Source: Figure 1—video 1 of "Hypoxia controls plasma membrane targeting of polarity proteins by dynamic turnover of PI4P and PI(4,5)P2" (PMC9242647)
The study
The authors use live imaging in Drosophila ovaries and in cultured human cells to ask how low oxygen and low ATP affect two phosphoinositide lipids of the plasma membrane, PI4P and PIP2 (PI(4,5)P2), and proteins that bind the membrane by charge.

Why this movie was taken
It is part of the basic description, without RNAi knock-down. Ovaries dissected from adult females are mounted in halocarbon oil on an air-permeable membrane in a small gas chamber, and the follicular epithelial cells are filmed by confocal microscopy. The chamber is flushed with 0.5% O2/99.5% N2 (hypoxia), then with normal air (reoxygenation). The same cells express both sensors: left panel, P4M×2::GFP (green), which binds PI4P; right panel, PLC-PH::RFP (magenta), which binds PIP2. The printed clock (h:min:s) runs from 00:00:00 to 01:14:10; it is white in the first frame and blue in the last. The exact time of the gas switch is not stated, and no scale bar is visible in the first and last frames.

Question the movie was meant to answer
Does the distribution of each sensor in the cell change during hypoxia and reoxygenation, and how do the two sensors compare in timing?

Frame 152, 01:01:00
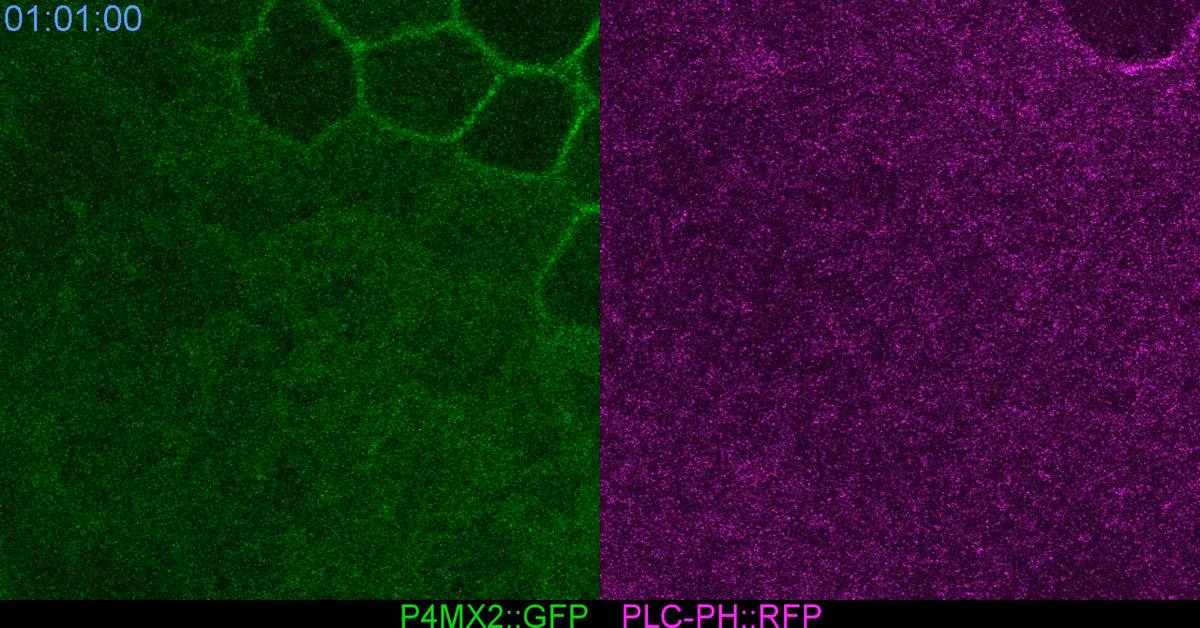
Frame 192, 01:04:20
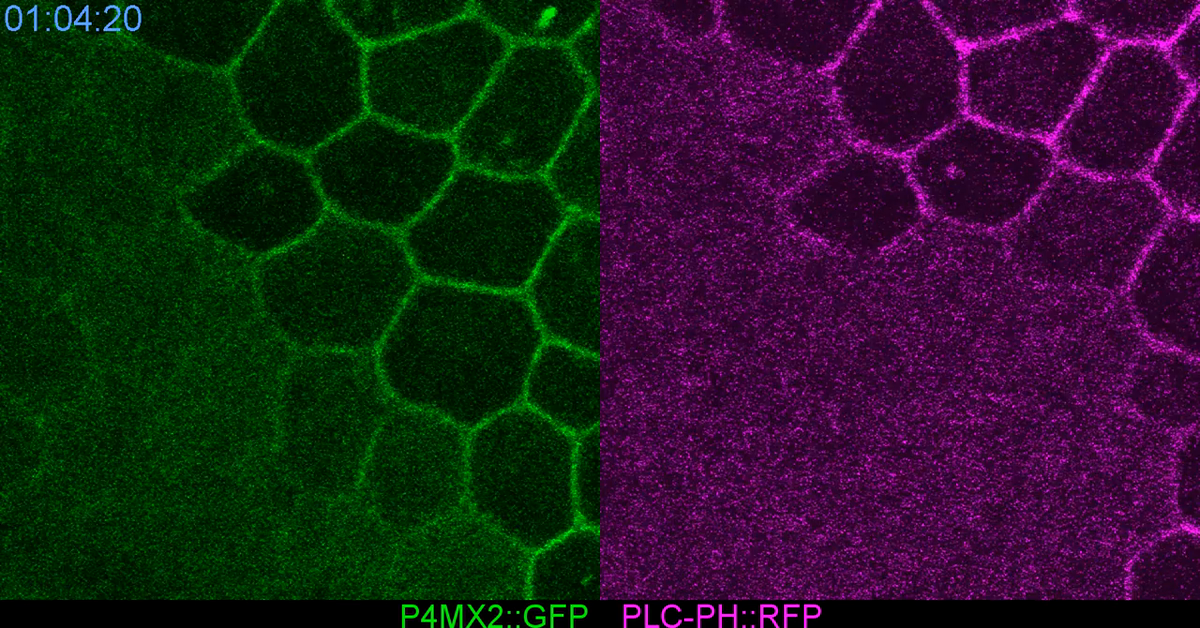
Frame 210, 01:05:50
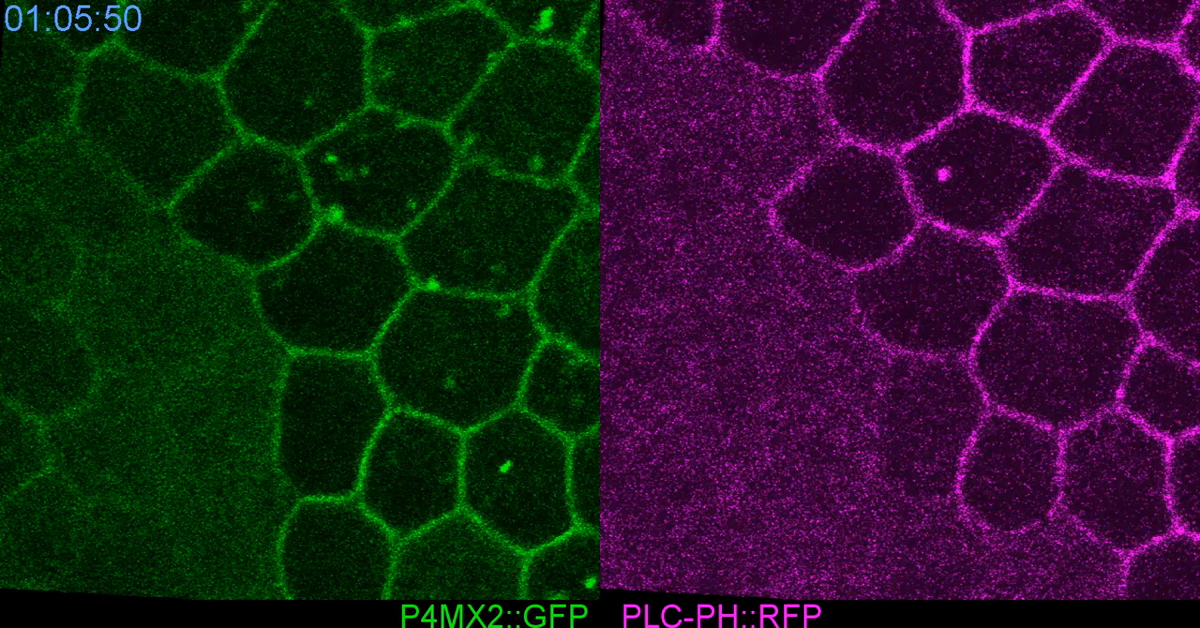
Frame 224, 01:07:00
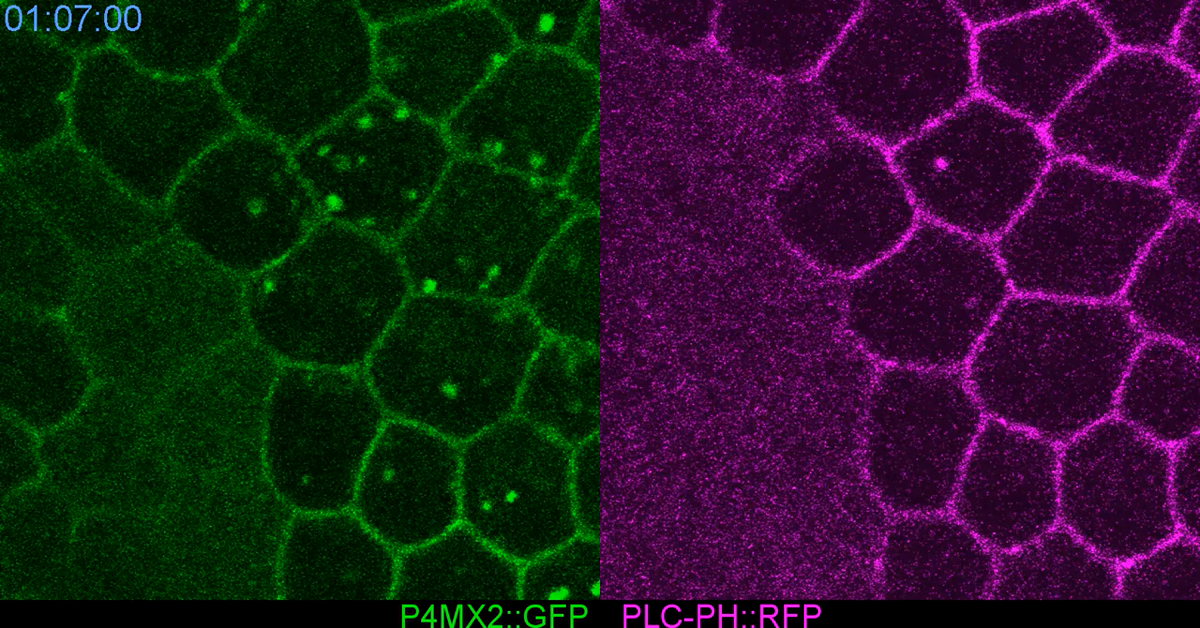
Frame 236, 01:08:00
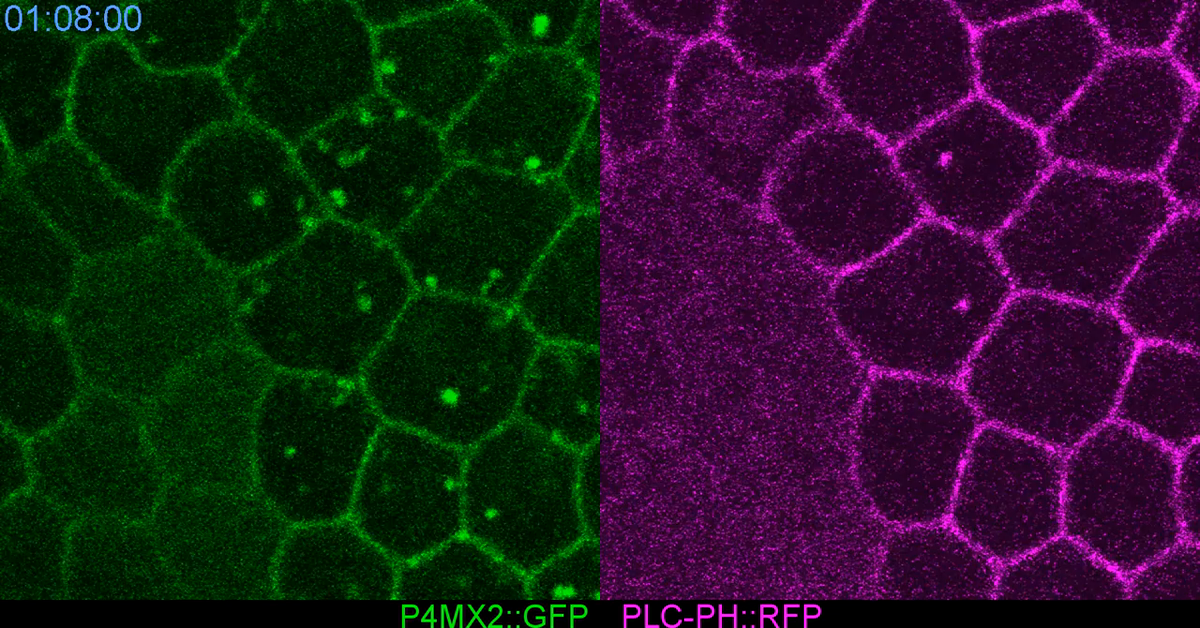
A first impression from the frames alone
Organelle PI4P return is not locked to each cell's own plasma-membrane recovery, and its order with PIP2 flips. Seen: cells of the early group regain PI4P borders by about 01:01:00 but show most of their puncta only from about 01:05:20. Cells lower in the sheet with PI4P borders at about 01:03:50 already show a punctum at 01:05:20. The late central cells gain borders by about 01:09:30 and a punctum at about 01:10:10–01:10:40, before a distinct PIP2 outline. The delay thus appears to shrink from several minutes to about one, and organelle PI4P moves from after PIP2 to before it. Inference: organelle refilling may follow time since air, or a tissue-wide factor, while plasma-membrane recovery follows a local threshold. PIP2 is not a prerequisite for organelle PI4P.

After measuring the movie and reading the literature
Organelle PI4P precedes PIP2 in few slow cells
When air returned to one oxygen-starved sheet of fly egg-chamber cells, the first internal spot of the lipid PI4P appeared after half-recovery of the surface lipid PIP2 in 22 of 27 cells, but before it in 5 slow, late cells, of which only one passes every check made here.

The claim that organelle PI4P is uncoupled from a cell's own surface needs a z-stack, an organelle marker, an ATP readout and a second ovary with both sensors. None is available, and my one attempt at repetition, on Fig 1 video 3, failed for want of puncta. What follows is from one section of one movie.

After air returns, recovery sweeps from upper right to lower left. I timed surface PI4P, PIP2 and the first persistent PI4P spot in 27 cells. Measured from half-recovery of surface PI4P, the wait for a spot is 240 s in 7 early cells, 130 s in 14 middle cells and 80 s in 6 late ones. The trend leans on the late cells: without them it is not significant (p=0.17).

The change of order is real for the first spot in 5 of 27 cells, but fragile. Two of the five had not finished PIP2 recovery when filming stopped, and one showed only a transient early spot. By half-time of the spot signal, the flip holds in 3 of 23 cells and fails in one of the two central cells that the reader named; only the other, cell 20, passes both measures with complete recovery. Faint PIP2 was already on the border of these two cells before their first spots. The movie therefore does not prove that PIP2 is dispensable for organelle PI4P.

Nor does it show uncoupling. Late cells fill their surface slowly. From the onset of surface PI4P on two-cell borders, the wait is about 190 s, and spot time follows onset with slope 0.86+-0.08. A purely tissue-wide clock predicts slope zero. Some shortening remains (rho -0.43, p=0.04), and the lag does not correlate with each cell's own PI4P-to-PIP2 gap (rho -0.05), which counts against my preferred account: a sequence started in each cell, with surface steps stretched in slow cells. That cause is inferred. Competition for free sensor and section sampling remain live rivals; end spot number did not track recovery order (p=0.33), but two spot-poor early cells are late.

The source paper reports surface PI4P before PIP2 and before puncta, plots surface signals only, and says the organelle pool fills after full surface replenishment. Late cells qualify that statement modestly: a first spot can appear before 90% surface recovery. It also reports, in RNAi cells, that the two pools can separate. What is left as new is the cell-to-cell spread and a few wild-type exceptions in one movie.

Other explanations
A) Sensor competition (about 25%, can act together): a fast surface overshoot takes the free P4Mx2 and delays visible spots in early cells; slow cells keep free sensor. For: surface index overshoots and falls around spot return (a check traces); the authors raise free sensor for RNAi cells. Untested: needs a second sensor or expression levels.
B) Time since air or a tissue-wide factor as sole cause (about 5%; first reader): predicts slope 0; measured 0.70 and 0.86. A partial early floor near 01:05 is not excluded: slopes are below 1.
C) Sampling in one optical section (about 20%): spot-poor cells 1 and 6 are late, and cell 14's early spot is transient. Against: end spot number does not track recovery order (rho 0.20, p=0.33), and the trend survives selection of spot-bearing cells; registration shifts around 01:05:20 are 0-2 px. Only a z-stack can settle it.
D) Low RFP contrast delaying apparent PIP2 onset in slowly rising cells: not excluded for the 5 borders; visible faint PIP2 in the central pair speaks for it. It does not explain a late R50.

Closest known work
PMC9242647 (source; the only paper opened): same surface-before-puncta order, and dissociation of the two pools in RNAi cells. Left as new: the spread of lag between wild-type cells and the first spot before PIP2 half-recovery in 5 of 27 of them. PMC11099152 and PMC10176212 (search openings only, not opened): PI transfer to organelles, and PI4P/PIP2 at C. elegans wounds; what was shown gives no recovery order after energy loss. Four searches of titles and abstracts found no such report; this is a limited search.

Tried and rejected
Whole-cell border index: contaminated by recovered neighbours; replaced by interior clearing and two-cell borders. Quadrant spot counts counted border maxima; not used, so baseline puncta density was not compared. G90 in cells 7, 8, 48 and 10% times in 10 and 30: unreliable. Pair 14-12 has an RFP onset of 01:05:30, probably from a recovered neighbour; it was kept in the statistics. Checks returned no output. A check (Fig 1 video 3) ran, but split cells and placed some spots before recovery; it is evidence for neither side.

